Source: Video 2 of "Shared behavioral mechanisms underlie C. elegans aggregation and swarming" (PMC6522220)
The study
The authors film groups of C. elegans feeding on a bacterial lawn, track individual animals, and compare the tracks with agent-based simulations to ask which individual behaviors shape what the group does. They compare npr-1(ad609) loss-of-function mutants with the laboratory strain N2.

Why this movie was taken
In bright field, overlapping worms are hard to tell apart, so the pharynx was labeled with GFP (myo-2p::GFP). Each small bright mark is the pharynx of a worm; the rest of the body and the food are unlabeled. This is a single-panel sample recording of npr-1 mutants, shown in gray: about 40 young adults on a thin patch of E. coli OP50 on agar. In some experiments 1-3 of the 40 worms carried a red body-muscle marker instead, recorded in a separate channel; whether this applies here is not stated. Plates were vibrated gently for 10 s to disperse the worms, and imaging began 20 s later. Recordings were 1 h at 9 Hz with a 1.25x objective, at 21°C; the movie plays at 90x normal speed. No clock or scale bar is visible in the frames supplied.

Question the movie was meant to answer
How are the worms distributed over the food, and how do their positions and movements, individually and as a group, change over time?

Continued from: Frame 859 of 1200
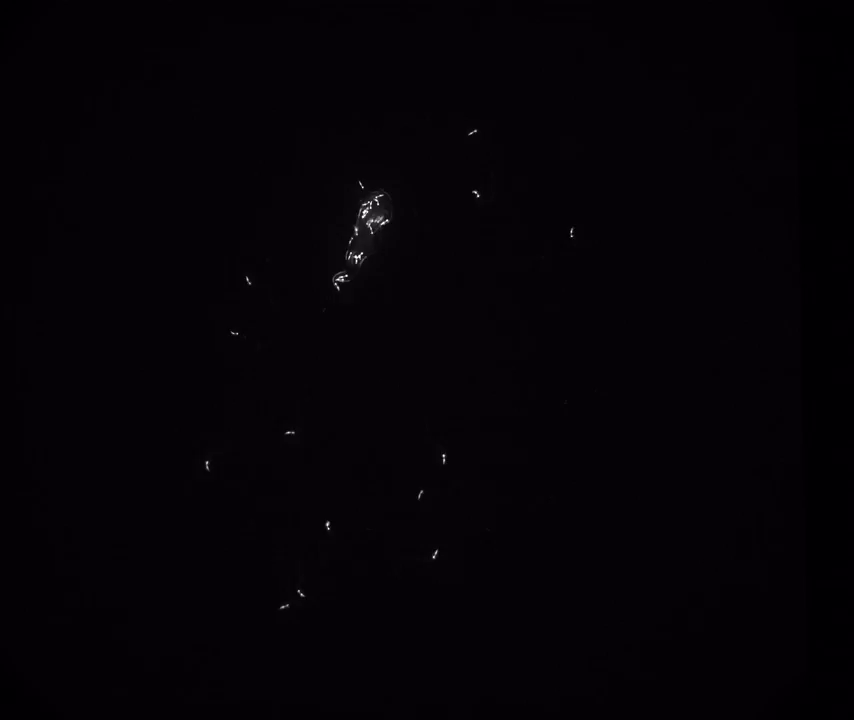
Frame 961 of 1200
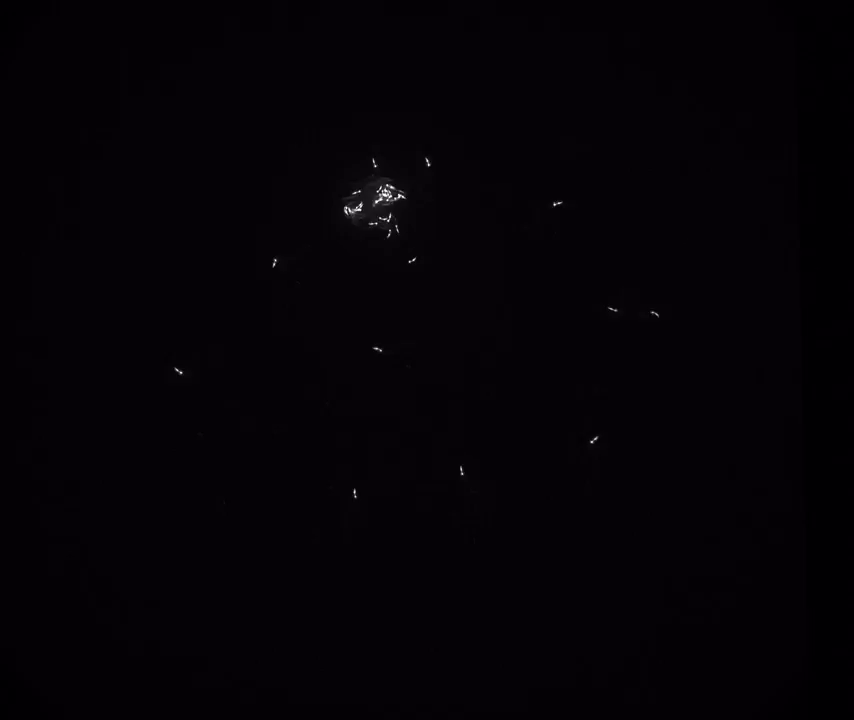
The worms turn the narrow neck back into one cluster: instead of splitting off, the knot at its tip briefly becomes the densest part. Within about 50 seconds many heads are packed there and the opposite end thins, so worms probably moved along the neck toward their neighbors. By about a minute and a half the group is compact again.

Over the rest of these five minutes its worms spread into a wedge, then a band, then an arc with a file of heads leading off one end, before gathering into three bunches joined by faint bodies. The whole group also moves. Its middle first shifts slightly toward the knot, then reverses and travels about 0.7 of a body length toward the nearest rim of the occupied circle, ending more than a body length from where the knot lay. This is the largest displacement so far. Uneven returns at the edge could cause it. In other work npr-1 groups sweep across food as they deplete it, but a shift of this size cannot show that here.

Outside, about 8 to 15 worms are seen, with no lasting rise, so the possible loss I noted last time is not sustained. Close pairs and a loose foursome on the far side disperse, again showing weak retention in small groups.

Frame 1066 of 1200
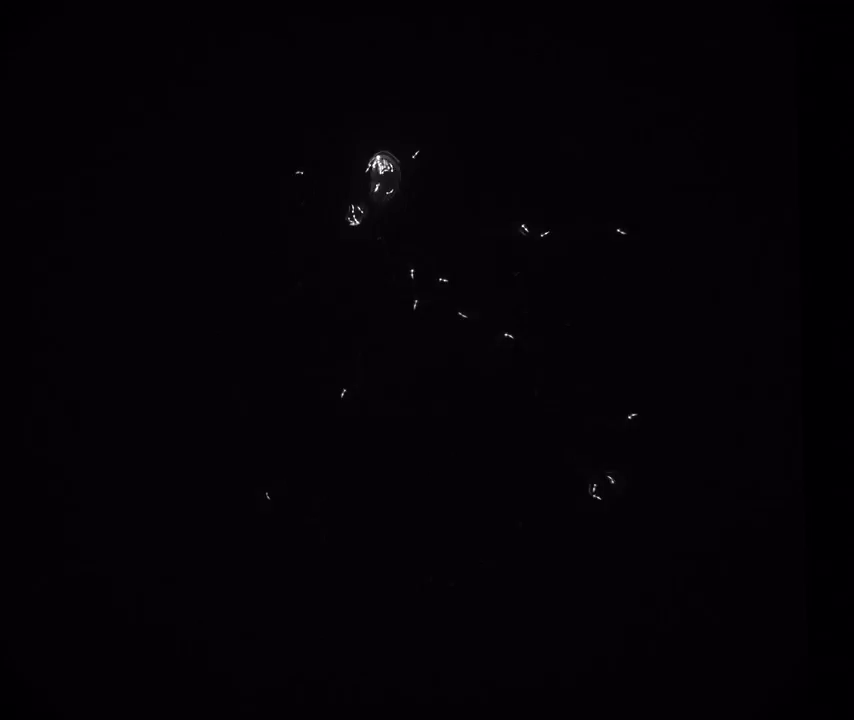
The cluster is now losing worms and may be starting to divide. Over these five minutes the worms outside it rise from about 9, shortly after an elongated phase, to around 16, with several now in the interior, so departures have outpaced returns. That reopens the net loss I dismissed last time. The cluster rounds up midway, then stretches into two lobes and narrows. About six heads end up in a compact knot, separated by a visible gap from a smaller main group.

A gap between heads does not prove separation: the knot is far shorter than a worm, so its members' unlabeled bodies may still reach the main group, and earlier necks were drawn back in.

With fewer neighbors, each leaver has less chance of being turned back, so losses could feed on themselves. Local food depletion could add to this, though chance fluctuation remains possible. A tight group of three or four worms on the far flank thins to a pair, while a trio forms elsewhere.

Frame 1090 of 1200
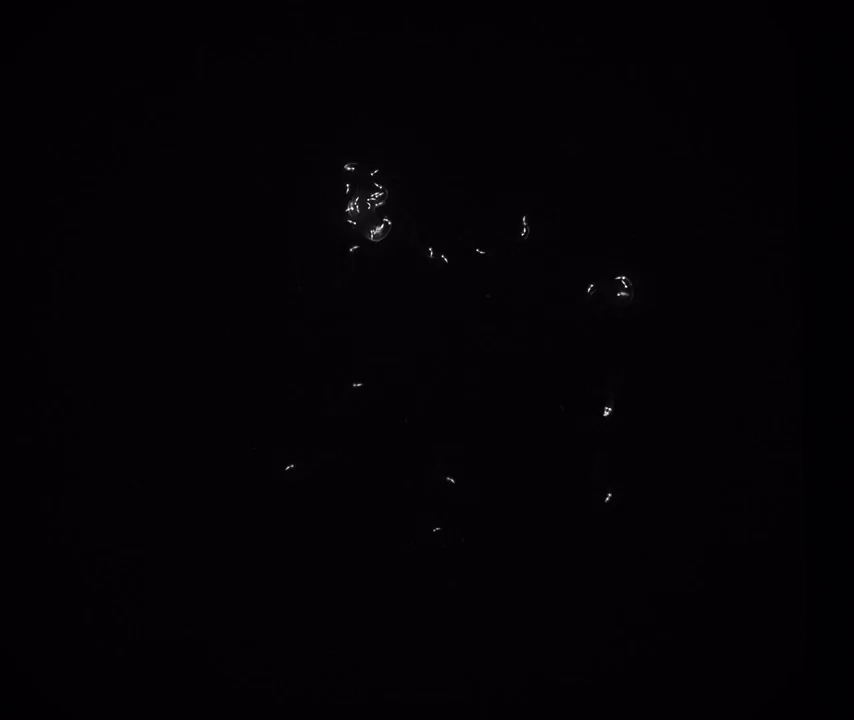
The worms close the gap within about 12 seconds: heads string out between knot and main group, so the apparent division was another internal rearrangement. Over these roughly 70 seconds they line up in three bunches, spread into two rows, then pack into a compact group with heads mostly around its rim. They end loosely spread, with single heads at both ends, as either leavers or arrivals would appear. As the knot is re-absorbed the group's middle moves by up to nearly half a body length, away from the nearest rim of the occupied circle. Contact and returns at the edge probably still hold the group together.

The net loss persists but is not accelerating. About 15 to 18 worms stay outside at each view, against 8 to 15 earlier, which weakens my suggestion that losses feed on themselves; exchange may simply have settled at a smaller cluster.

With more roamers, encounters outside look frequent. A loose gathering beside the cluster condenses into two tight bunches, then scatters within about 12 seconds. Later three worms bunch on the far flank and are still close at the end, too briefly to call a new cluster.

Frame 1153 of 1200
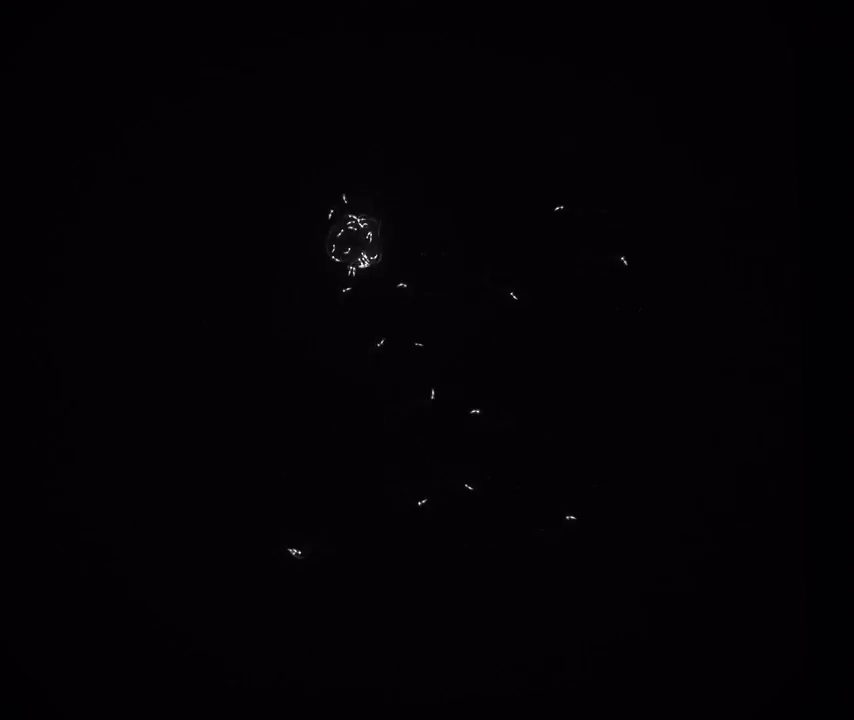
The cluster pauses and then resumes its move inward, away from the nearest rim of the occupied circle and toward the area where most roamers are. For about 90 seconds its worms pack, line up heads along that side, form lobes and pack again with little net movement. Over the next 95 seconds or so, the whole group shifts by about half a body length, and two heads end just outside its trailing side. Uneven reversals or recruitment at the leading edge could produce this. Local food depletion, which makes npr-1 groups sweep across lawns in other work, may contribute, but one short drift cannot show it.

The worms end in a rounder group, most heads near its rim and few at its center, probably with unlabeled bodies lying between.

About 13 to 16 worms stay outside, supporting a settled exchange at a smaller size. The far-flank trio thins to a pair and then a single, and two other trios disperse faster. Several roamers finish strung through the interior, again against any strict border preference.

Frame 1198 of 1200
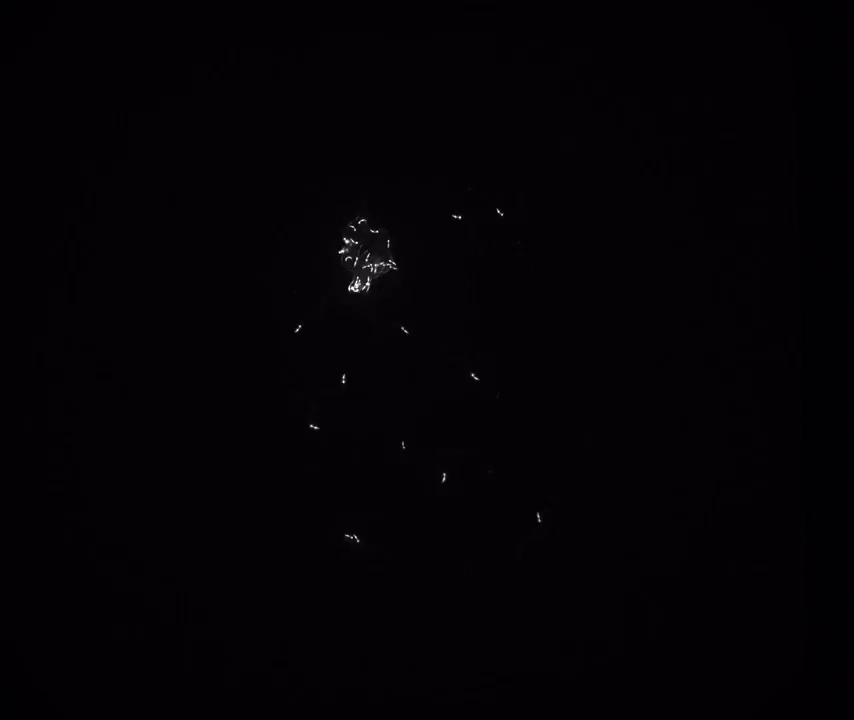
The worms end the hour still held in one cluster, which probably regains a few members. About 12 roamers remain outside in the last views, against roughly 15 midway through these two and a quarter minutes, and more than 20 heads are countable inside. This weakens my idea of settled exchange at a smaller size: membership seems to fluctuate.

Early on the cluster packs tightly, leaving heads strung behind it in a file with singles beyond. Within about 45 seconds the file shortens into the mass, so its members probably turned back or were rejoined. A rounded lobe then bulges toward the interior and ends as a dense knot of heads, which could be drawn in or lead movement that way. The recent drift slows after about 45 seconds, so these frames show no sustained sweep across food.

A line of about five worms along the far border leaves only a close pair, so small groups still fail to hold members. Roamers now mostly stay inside the rim of the occupied circle: heads are less than half as dense near the rim as inside it, the reverse of the first minutes. Grazing of the border food could explain this, but so few worms over two minutes could differ by chance.

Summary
These worms lack NPR-1, which in other work restrains the RMG circuit; without it, worms on food move fast in ambient oxygen and tend to aggregate (PMC4440410). myo-2p::GFP marks only pharynxes, so heads are tracked and bodies mostly unseen. The worms began to one side and within about 75 s spread over a sharply bounded circle about seven body lengths wide, probably the lawn, which they rarely left. Brief groups formed, and from about 3.7 min one cluster held its place inside the circle. A second group beside it grew from about 5 min to some ten heads at 10–13 min, thinned to about four by 16–17 min and was gone by about 19 min. Worms outside fell from about 18 to 12 between 16 and 20 min, then stayed near 8–15 until about 49 min. Inside, heads re-sorted continually into lobes, necks and rims, yet every apparent split closed. Worms outside rose to about 15–18 near 53–54 min. The cluster moved about one body length toward the nearest rim between 44 and 53 min, then slightly more than that back inward by 59 min. It ended intact, with about 12 outside. Slowing among neighbors and reversing at the edge probably maintain it, but neither was resolved here.

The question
The movie answers this partly. At group level the answer is clear: worms start dispersed (frame 1), pass through two coexisting clusters (frame 247), and settle into one persistent, internally active cluster surrounded by roamers (frames 592, 961, 1198). Its middle wanders by only about a third of a body length for some 43 min, then shifts outward and back. Small groups usually disperse within minutes. Placement relative to food is partly answered if the circle is the lawn: roamers were about twice as dense near its rim as inside for the first 15 min, evenly spread by about 45 min, and sparse at the rim at the end. At individual level the answer is weak. Fast roamers cover up to about a body length in 6 s, but identities are lost in contacts, so reversals and residence times cannot be read. One recognizable worm, with a smaller, dimmer pharynx, repeatedly stayed put alone for minutes (about 11–15, 27–30 and 37–44 min). One recording without N2 cannot attribute any of this to npr-1.

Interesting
1. Small groups dissolved while the large cluster survived repeated stretching. Retention may increase with group size, because leavers meet more neighbors. I am moderately sure of the pattern, less of the cause. Leaving and rejoining rates could be measured against group size using sparsely red-labeled worms.

2. Heads repeatedly gathered at two ends joined by faint bodies (frames 247, 592), though this arrangement came and went. Worms may align alongside one another, facing opposite ways, or heads may seek the rim's fresher air. Heads scattered through the interior (frame 1198) argue against a strict rim preference. Confidence is low to moderate; labeling whole bodies and varying ambient oxygen would separate these ideas.

3. Two things changed late: the cluster left its long-held place, and roamers lost their early preference for the border. Grazing that thins the food under the cluster and at the rim could explain both, but the cluster moved out and then back, which fits one-sided recruitment or chance as well. Confidence in a cause is low. Imaging fluorescent bacteria during longer recordings, with different lawn thicknesses, would test whether depletion comes before either change.

